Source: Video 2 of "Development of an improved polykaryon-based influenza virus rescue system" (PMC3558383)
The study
The authors work on recovering influenza A virus from cultured human 293T cells transfected with eight plasmids, which together carry all the viral gene segments. They test what happens when a further plasmid, expressing the envelope glycoprotein (Env) of Maedi-Visna virus, a sheep lentivirus, is added.

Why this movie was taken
It shows the effect of the Env plasmid on the cells themselves, without influenza plasmids. 293T cells received 0.4 µg of a GFP-expressing plasmid plus 0.4 µg of the Env plasmid; a companion movie uses an inert plasmid in place of Env. Green is GFP, marking cells that contain the fluorescent protein; Env itself is not labelled. Grey is phase contrast, showing all cells. Single panel, 20x objective, cells in medium with serum. Filming runs from 19 h to 46 h after transfection (27 h, 163 rounds, about 10 min apart), played at 4200 times real speed. The printed clock starts at 0 h when filming begins. No scale bar.

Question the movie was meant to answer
How do the cells and the distribution of GFP behave over time when Env is expressed?

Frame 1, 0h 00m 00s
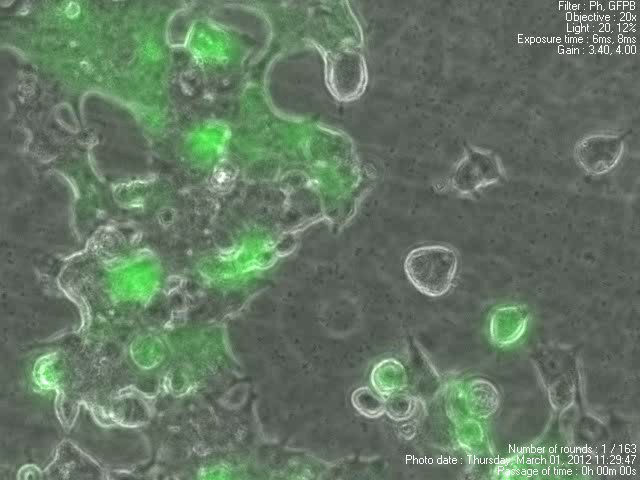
These human 293T cells are making two plasmid-encoded proteins: GFP, which is soluble and spreads through whatever cytoplasm it can reach, and Maedi-Visna Env, which should travel through the secretory pathway to the cell surface. Lentiviral Envs normally bind a receptor on a target cell and then insert a fusion peptide, merging virus and cell membranes. On a cell surface, the same machinery can join a cell to its neighbours, whether or not those were transfected. The movie tests whether this happens: fusion should pool cytoplasm, so GFP would spread and dim as multinucleated syncytia grow.

At 19 h after transfection, fusion has probably already begun. Much of the cell mass forms broad, flat sheets, far larger than the single cells nearby, with few visible internal boundaries and smooth, concave free edges that suggest a continuous cortex pulled between adhesion points. Dim, diffuse GFP fills large parts of these sheets, as expected if a few expressing cells shared their GFP with many others. Compact, bright cells lying on or among them have apparently kept theirs undiluted. GFP-poor areas suggest that mixing is incomplete or that some cells remain separate. Away from the mass, single cells, some GFP-positive, remain unfused, perhaps for lack of contact. One frame cannot exclude tightly packed, weakly expressing cells; GFP entering a dark neighbour would be stronger evidence.

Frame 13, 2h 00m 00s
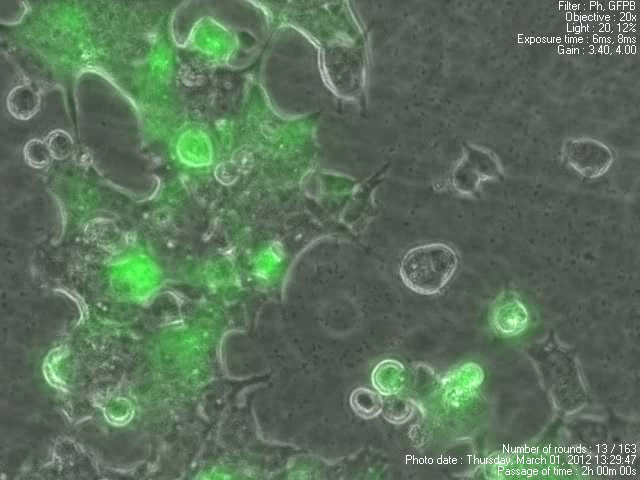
The fused-looking mass is now contracting and losing adhesion, with limited signs of new mixing. Its outward lobe draws back mostly after the first 40 minutes, leaving a small GFP-positive piece tethered by spiky processes. Deeper concave arcs form between the remaining anchor points, probably because actomyosin tension is overcoming weak attachment, as is common in 293T cells.

The best fusion candidate is a round GFP-positive cell in the lower mass: its outline disappears within about 40 minutes and its signal becomes continuous with the adjacent dim sheet. It could instead have spread flat beside or over the sheet. Elsewhere, one bright central cell rounds up sharply, and another bright patch tightens into a compact cell, so both still hold concentrated GFP. A large GFP-poor area persists, so cytoplasmic mixing remains incomplete.

Beside the mass, a rounded GFP-negative cell is replaced by a close pair, probably through division. The isolated cells remain separate, consistent with fusion needing contact.

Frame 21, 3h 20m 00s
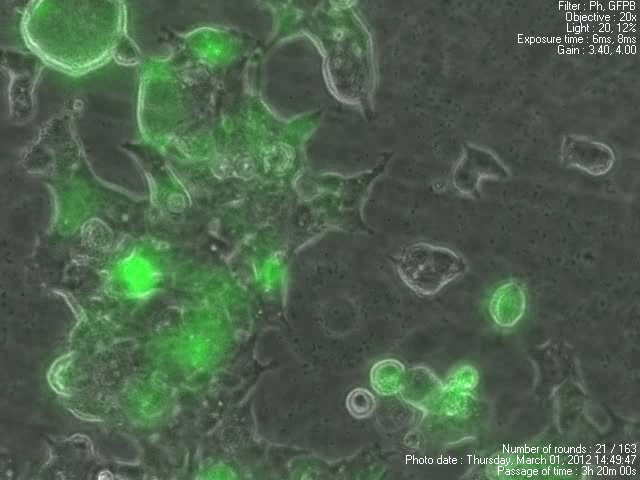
The sheet at the upper edge of the mass now behaves as one giant cell, the strongest support so far for a syncytium. After little change in the first 10 minutes, it pulls away from the central mass, loses its link by about 2h40, and rounds into a smooth, phase-bright ball many times the size of a single cell. GFP fills it fairly evenly, as expected of one shared cytoplasm under one contractile cortex. Adhesion probably failed against actomyosin tension; death is not evident yet.

The bright central cell that had kept its GFP stays round until 2h40, then loses much of its signal within 10 minutes, and its outline fades away by 3h20. Fusion and dilution into the adjoining sheet could do this, but the surrounding sheet does not brighten and the signal summed over cell and sheet falls, so lysis with GFP leakage, or detachment of the cell, fits at least as well.

The lower mass also becomes more compact, with broader diffuse GFP, while an intensely bright cell persists nearby. The close GFP-negative pair flattens, consistent with daughters re-adhering after division.

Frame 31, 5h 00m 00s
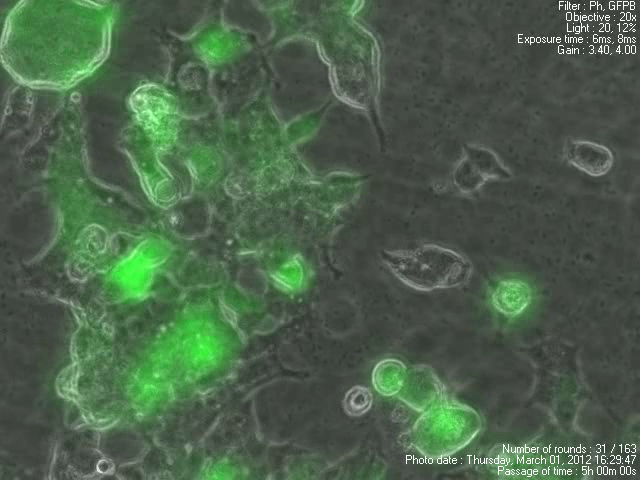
Contraction is now breaking up the central mass while fusion probably continues elsewhere. A smooth, dimly GFP-positive lobe first draws in from the neighbouring sheet and rounds, then between 4h30 and 4h40 collapses abruptly into a lumpy, granular, phase-bright body. Such speed fits anchorage failing under cortical tension, which would crumple the surface of a flat cell as it shrinks. GFP stays concentrated in the remnant, so the membrane has not completely ruptured, and the texture alone does not show death.

The giant detached ball becomes briefly angular at about 4h40, then rounds again with evenly spread GFP. The small cell touching it disappears as this happens, through fusion or displacement.

In the separate GFP-positive cluster, a bright round cell merges into its neighbour's outline by 4h10, leaving one larger, smooth-edged body by 5h. This suggests fusion, although both partners already held GFP. GFP patches in the lower mass also become continuous, through mixing or compaction, while the intensely bright cell beside them remains distinct. A nearby isolated GFP-positive cell rounds up, without contact, so rounding alone does not indicate fusion.

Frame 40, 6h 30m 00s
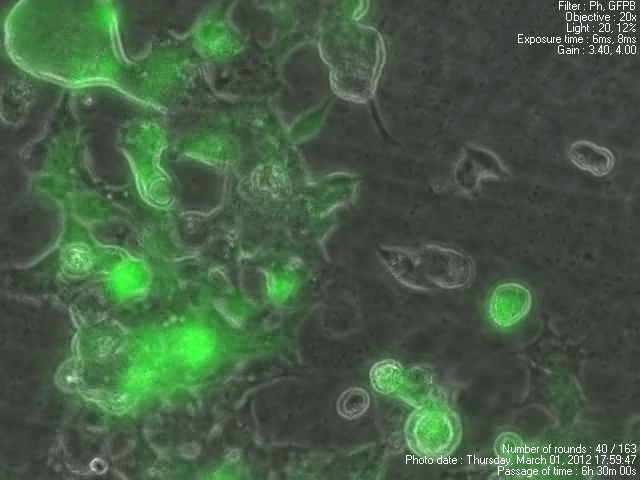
The collapsed granular body recovers and then probably joins the giant syncytium, the clearest new fusion candidate. From 5h20 to 5h40 it loses its phase-bright, lumpy texture and flattens while keeping its GFP, as expected of reversible contraction in a living cell, and by 6h it has parted into a smooth upper lobe and a stalk-like lower piece. By 6h20 the giant ball's edge runs continuously onto the upper lobe, and the ball is drawn out toward it. Membrane merger would explain this, but the ball may simply have spread against the lobe. Both already held GFP, and the ball's greater thickness makes it look brighter, so intensity cannot settle the question.

Tension still reshapes the mass: the central sheet's edge retracts, widening a gap, and the intensely bright cell rounds up without clearly losing GFP. In the separate cluster, the larger body becomes a ball by 5h20. The isolated GFP-positive cell spreads briefly, then rounds again, still unfused.

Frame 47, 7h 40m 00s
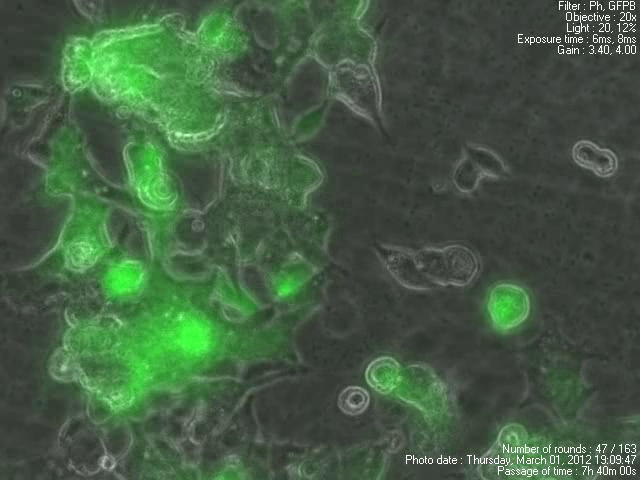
The giant syncytium abruptly loses its rounded shape and probably joins the neighbouring sheet into a still larger body. Its edge stays smooth until 7h20, but by 7h30 it is crumpled and phase-bright, and one GFP-positive outline runs on to the site of a formerly separate GFP patch. Contraction and rounding of the far lobe by 7h40 suggest that actomyosin now pulls the whole body together, supporting continuity with the sheet. Fusion could have triggered the collapse, though anchorage failure could have dropped the ball onto its neighbours. GFP remains concentrated, arguing against gross rupture.

In the separate cluster, the ball fails differently and probably bursts. Between 6h30 and 6h40 it turns into a flat, granular, dimmer area, and by 7h the cluster's summed GFP signal has dropped by about 30% with no matching gain in any neighbour. Re-spreading alone should keep the protein, and fusion should only move it, so leakage through a ruptured membrane, or loss of part of the cell, fits better; the residue keeps fading. The intensely bright cell and isolated cells remain distinct.

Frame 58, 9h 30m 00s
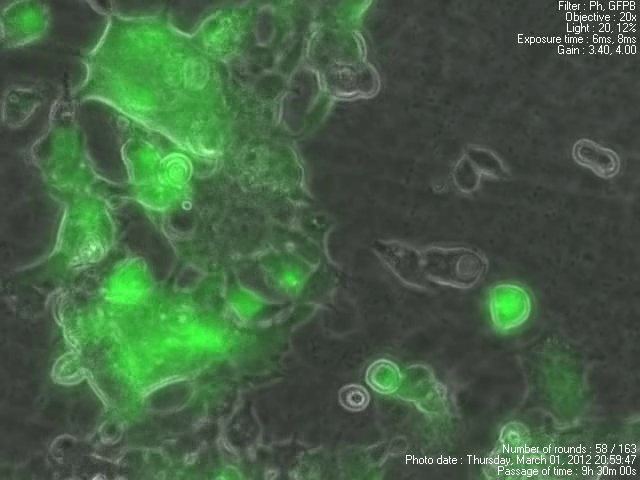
The giant syncytium recovers from its collapse and re-spreads, so contraction did not kill it. By 8h its crumpled edge has smoothed. From 8h20 it is a flat sheet with concave margins stretched between anchor points, and its diffuse, fairly even GFP supports one shared cytoplasm. Re-adhesion probably now balances cortical tension. The far lobe is still round at 8h and gone by 8h20, either absorbed or detached; a GFP-positive cell nearby at 8h40 could be it.

The lower mass spreads too: its lumpy, phase-bright side flattens and its bright core extends into an elongated patch. The intensely bright cell beside it holds its round shape until about 8h50, then becomes angular and borders the sheet without a clear gap. Its peak GFP falls only about 5%, too little for free exchange with a sheet that is dimmer beside it, so it has probably flattened against or onto the sheet rather than fused.

Between these masses, a GFP-positive cell retracts its tail, losing its apparent link to the lower sheet, while a rounded dome stays on top. The GFP-poor area persists, and the isolated GFP-positive cell remains unfused.

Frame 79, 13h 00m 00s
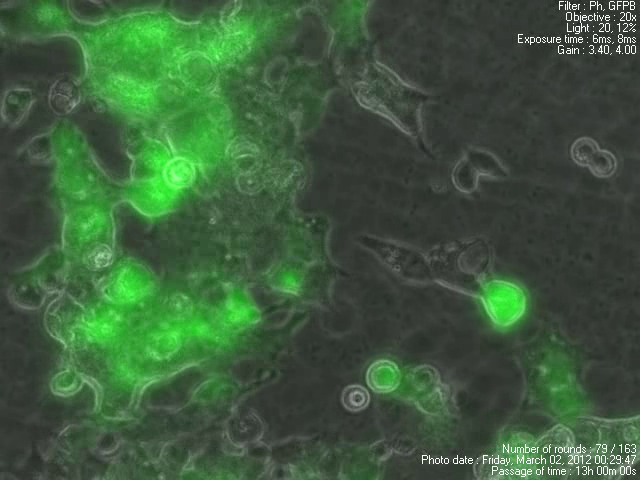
The giant syncytium spreads over or against the GFP-positive territories below it, but whether it joins them is unclear. It keeps a sharp margin until about 10h40. By 11h20–11h50 this margin fades and GFP continues down to the central cell carrying the rounded dome. Merged membranes would explain this, but so would overlap of thin cell edges, and a straight phase-bright line still separates part of the territory at 13h.

At the lower mass, a small angular GFP-positive cell, set off by dark borders at 10h40, rounds up by 11h20, then becomes ragged-edged and continuous with the sheet. It stays a concentrated bright patch to 13h, and its GFP does not dilute, so contact is clearer than fusion. The sheet's own concentrated GFP patch does even out, probably through mixing inside a shared cytoplasm.

The GFP-poor area spreads across a former gap and loses inner outlines. It is above the level of bare substrate but rises only slightly, so exchange with its bright neighbours is limited.

By 11h50 the isolated GFP-positive cell touches a process from an unlabelled neighbour, which remains dark at 13h. Contact may be necessary, but it is evidently not sufficient for visible GFP transfer within about an hour.

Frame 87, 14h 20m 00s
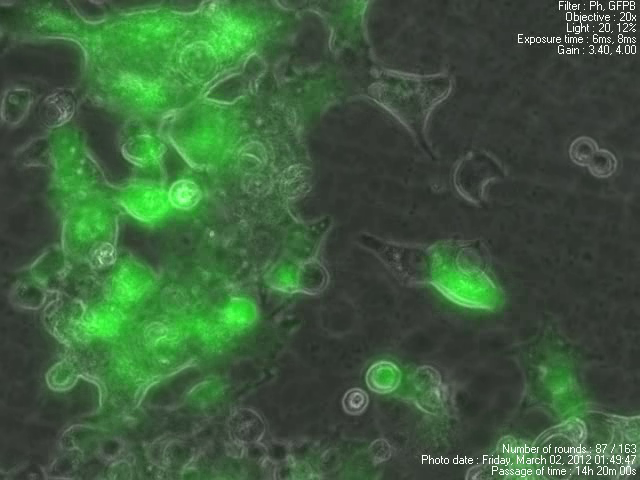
The isolated GFP-positive cell finally fuses with its unlabelled neighbour, the movie's clearest evidence so far that this Env-expressing culture joins cells. The pair touch for about two hours, and the neighbour is still dark at 13h40. By 13h50 dim GFP fills it up to its border while the donor stays brighter, as expected if a fusion pore has opened and soluble protein is diffusing through. Over the next half hour the recipient side climbs from about 60% to over 90% of the donor side's brightness, while the pair's summed signal stays nearly constant: GFP is shared, not newly made or lost. By 14h10 the neck between them has widened and the two form one smooth, lens-shaped body, probably as cortical tension expands the pore. Spreading over the neighbour is less likely, because GFP stops where the neighbour meets a tailed cell, which stays dark and so apparently remains unfused. The delay probably reflects slow Env–receptor engagement; merger itself is quick.

In the central mass, sharp margins and gaps reappear between the giant sheet, the territory below it and the dome-bearing cell, and a small GFP-positive piece rounds up. These territories had therefore probably only overlapped, although a syncytium could also tear under tension.

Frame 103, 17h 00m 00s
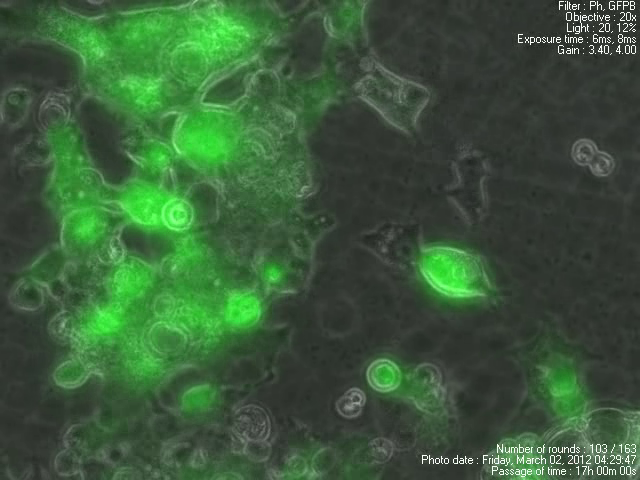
Mixing finishes early in the fused pair, supporting the merger I called. The two sides reach equal brightness by about 14h30, roughly 40 minutes after GFP first crossed, and the pair then stays a compact spindle, as expected of one cytoplasm under one cortex. Later the blunt end is brighter than the tapering end, probably because it is thicker. The tailed cell pressed against it shortens but stays dark, so prolonged contact still does not guarantee fusion.

In the lower mass, concentrated GFP patches soften and dim GFP gradually reaches the darker strip below the dome-bearing cell. Internal mixing could explain this, though creeping spread or thickening could too. The small cell that had become ragged against the sheet's margin has a sharp, round outline again and keeps its GFP concentrated, so it had not pooled its cytoplasm with the sheet.

Stress may be growing: the mass loses its lower anchored arcs, curved outlines within it give way to one large ring, and a clear, rounded, GFP-poor compartment appears beside the dome by 15h40. These could be vacuoles or blebs; the GFP-poor area also turns more granular. Death is not established.

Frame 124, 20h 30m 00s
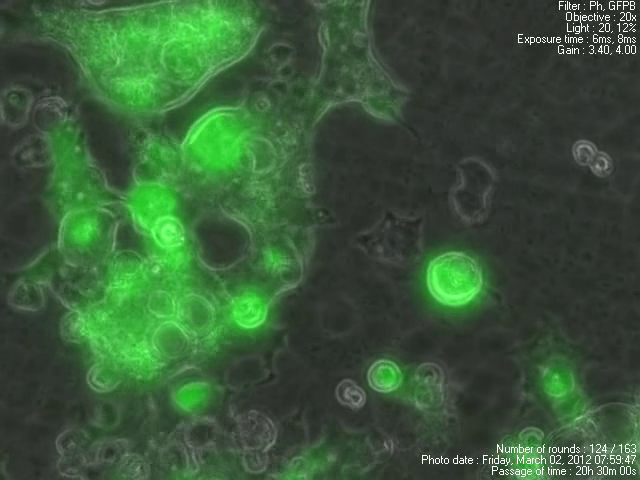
The angular cell at the upper free edge probably joins the adjoining strip while tension tears the existing sheet, but its GFP does not come simply from that strip. From about 17h40 to 18h30 GFP becomes visible inside the cell while its outline is still complete, and it is brightest at the far tip, away from the strip. That pattern points to the cell's own expression. Between about 19h10 and 19h40 the outline facing the strip disappears, signal in the cell rises further, and by 20h the two share a concave margin. Fusion of two expressing cells fits; the strip could instead have spread over it.

The clear compartment beside the dome shrinks away by 18h40. Close by, a new round opening appears by 19h20 and widens quickly by 20h30. As it is as dark as bare substrate, this is probably a through-hole enlarged by actomyosin tension, though a large vacuole is possible. The once GFP-poor sheet around it is now clearly brighter than the hole, so it probably shares some cytoplasm or makes its own GFP.

The giant syncytium withdraws behind a smooth margin. The fused pair rounds into one GFP-filled ball and leaves the still-dark tailed cell. More ring-like outlines in the lower mass suggest vacuolation, but GFP retention argues against widespread lysis.

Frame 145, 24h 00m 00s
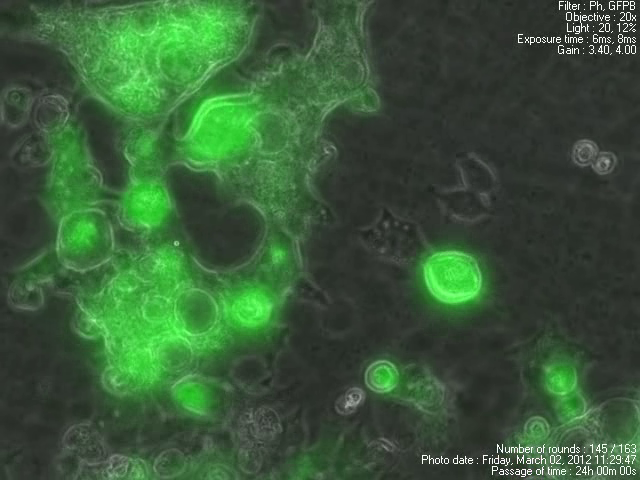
Tension continues to tear the central sheet while its surviving parts probably share more cytoplasm. The opening beside the dome-bearing cell widens mostly by 22h20, then lengthens more slowly until only a thin bridge closes its upper end at 24h. Its bare-looking interior and taut, smooth rim favour a through-hole pulled wider by actomyosin over a vacuole. Meanwhile the once GFP-poor sheet and the strip above it become more evenly GFP-positive, consistent with diffusion through merged membranes, though thickening during retraction would also raise signal.

The bright rounded dome softens slightly from about 22h20 but persists until 23h10, then is gone within 10 minutes. The bright connection beneath it dims with it, leaving a gap below the compact cell above. The local GFP signal drops by about 15% with no matching gain alongside, so lysis or detachment fits better than fusion into its neighbours. The bright cell at the lower margin blurs and broadens into the sheet, an uncertain fusion candidate.

One large, GFP-poor ring persists in the lower mass, as expected of a vacuole. The isolated fused ball keeps its GFP, becoming angular by 24h, while the nearby dark cell turns vesicular but remains unlabelled.

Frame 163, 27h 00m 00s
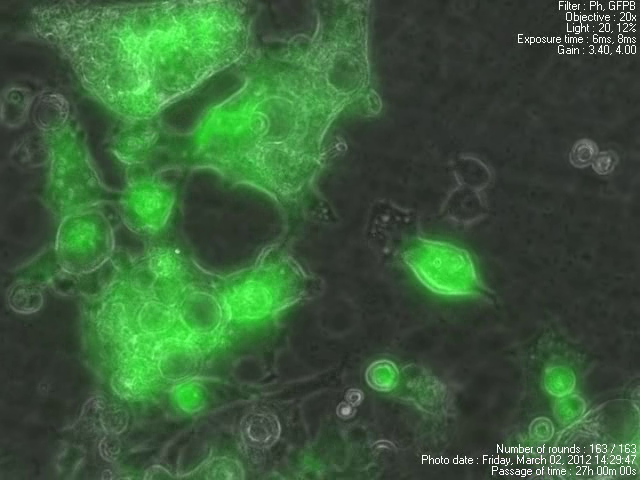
The concentrated GFP territory above the hole probably fuses with the dimmer sheet beside it. It keeps a sharp, folded margin until 24h30; GFP then rises across the sheet fastest between about 24h40 and 25h, and the margin itself is gone by 25h30. By 25h30 the donor has dimmed by about 12% while the sheet has brightened by about a third, nearest parts and far parts together. Donor loss with broad recipient gain fits diffusion through merged membranes, though flattening of one and contraction of the other could contribute. A bright patch persists at 27h, so mixing is incomplete.

Tension still remodels the mass: a slit opens beside the giant syncytium by 25h30, while the arm bordering the hole thins to strands as the sheet and lower mass draw apart. The bright lower-margin body broadens into the retracting arm, perhaps pooling their cytoplasm, though its peak GFP does not fall.

The isolated fused body lengthens into a spindle with a trailing process, suggesting re-adhesion by a living cell; its vesicular neighbour stays dark. The large ring persists. At 46 h after transfection, GFP retention argues against widespread lysis. In the companion movie without Env, cells at this time are still separately outlined and no giant sheets form, which supports Env as the cause.

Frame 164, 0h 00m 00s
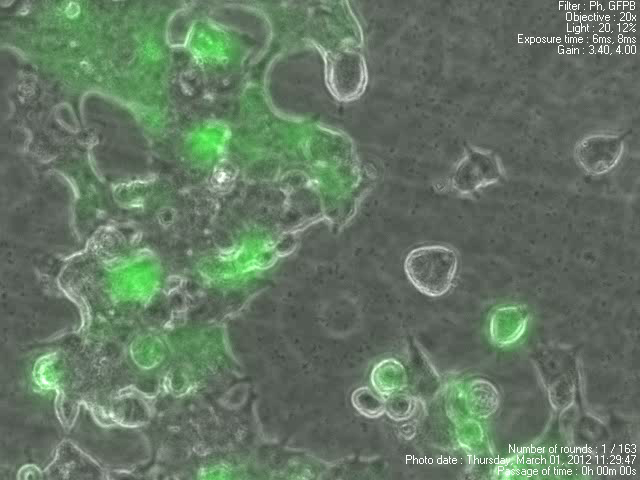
The cells have not reversed: the clock and date return to the first round, so the movie has restarted, and this frame is useful only as the 19 h baseline for the 46 h endpoint. At 19 h, GFP sits in compact bright cells and separate dim sheets, with granular, nearly GFP-free areas between them. By 46 h, GFP reaches most of the remaining mass, including most of the lower part. That net shift fits cytoplasmic pooling through repeated fusion, combined with retraction and tearing.

My opening expectation of simple dimming was incomplete. Fusion only redistributes GFP, yet much of the mass ends brighter, so continued synthesis probably added protein, while contraction thickened the cell layer; the darker phase background also exaggerates the contrast. Ongoing synthesis could also reveal late-expressing cells without any fusion, so endpoints alone prove little. The GFP transfer into a dark neighbour near 13h50 remains the stronger evidence.

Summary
Maedi-Visna Env probably reaches the surface of these 293T cells and joins them to touching neighbours. Soluble GFP reports such mergers by spreading through the shared cytoplasm. At 0h (19 h after transfection), broad, dimly GFP-positive sheets suggest that fusion is already advanced. Cortical tension then repeatedly reshapes them: by 3h20 one sheet detaches and rounds into a giant ball with even GFP, which collapses near 7h30 and re-spreads by 8h20. Several apparent mergers remain uncertain because spreading cells can overlap; sharp margins returned after some, and a few bright cells (2h50, 6h40, 23h20) lose GFP with no neighbour gaining it, which looks more like lysis or detachment.

The clearest fusion comes at 13h50, when an isolated GFP-positive cell fills its previously dark neighbour after about two hours of contact. The two sides are about equally bright by 14h30 with their total signal conserved, and the pair forms one large ball by 20h30. Later, tension opens and widens an apparent hole in the central sheet, from 19h20 to 24h, while GFP spreads through more of the mass. At 27h most GFP is retained, so widespread lysis is unlikely. The final frame is only the movie restarting.

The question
Cells expressing GFP, and presumably Env, form broad sheets that contract, round, re-spread and tear, while GFP goes from compact cells and separate patches (0h) to more continuous territories (13h, 20h30, 27h). The transfer at 13h40–14h30 is the strongest evidence of cytoplasmic mixing. The sheet at 24h40–25h30, where a bright territory dims as its neighbour brightens, is a good second case. The upper-edge cell at about 19h30 is weaker, because it already held GFP before its outline merged. In the companion movie with the inert plasmid, cells stay small and separately outlined and no giant sheets or balls form, which supports Env as the cause. Total GFP signal roughly doubles here and rises about 2.4-fold in the companion, so brightening comes largely from continued synthesis and only its redistribution points to fusion. Mixing stays incomplete. One field of each, without labelled Env or a membrane or nuclear marker, cannot count fusions or show which cells carried Env.

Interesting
1. Contact often fails to cause visible fusion. The tailed cell stays dark beside the fused pair, although it and the recipient were parts of one compact dark body early on, and a round GFP-positive cell in the separate cluster remains distinct to the end. Env or receptor levels may be limiting; the receptor for these sheep viruses has not been conclusively identified and is probably a common membrane molecule (PMC3761241). The selectivity is fairly clear, its cause a guess; surface staining for Env and graded Env doses, with a second cytoplasmic dye in recipients, could test it.

2. Giant syncytia survive abrupt collapse. Re-spreading by 8h20 suggests reversible actomyosin contraction rather than death. I am fairly confident of recovery, less of the mechanism; blebbistatin, stronger substrate coating and a viability dye would separate the roles of tension, adhesion and injury.

3. A flat cell near the separate cluster, dark at 0h, becomes faintly GFP-positive at 5h and keeps brightening smoothly to 27h, about seven-fold in all. The fused pair equalised in about 40 minutes, and companion cells without Env also brighten gradually, so late plasmid expression is more likely than transfer. Confidence in the gain is high, in its source moderate; photobleaching that cell, or mixing cells carrying two different fluorescent proteins, would test it.

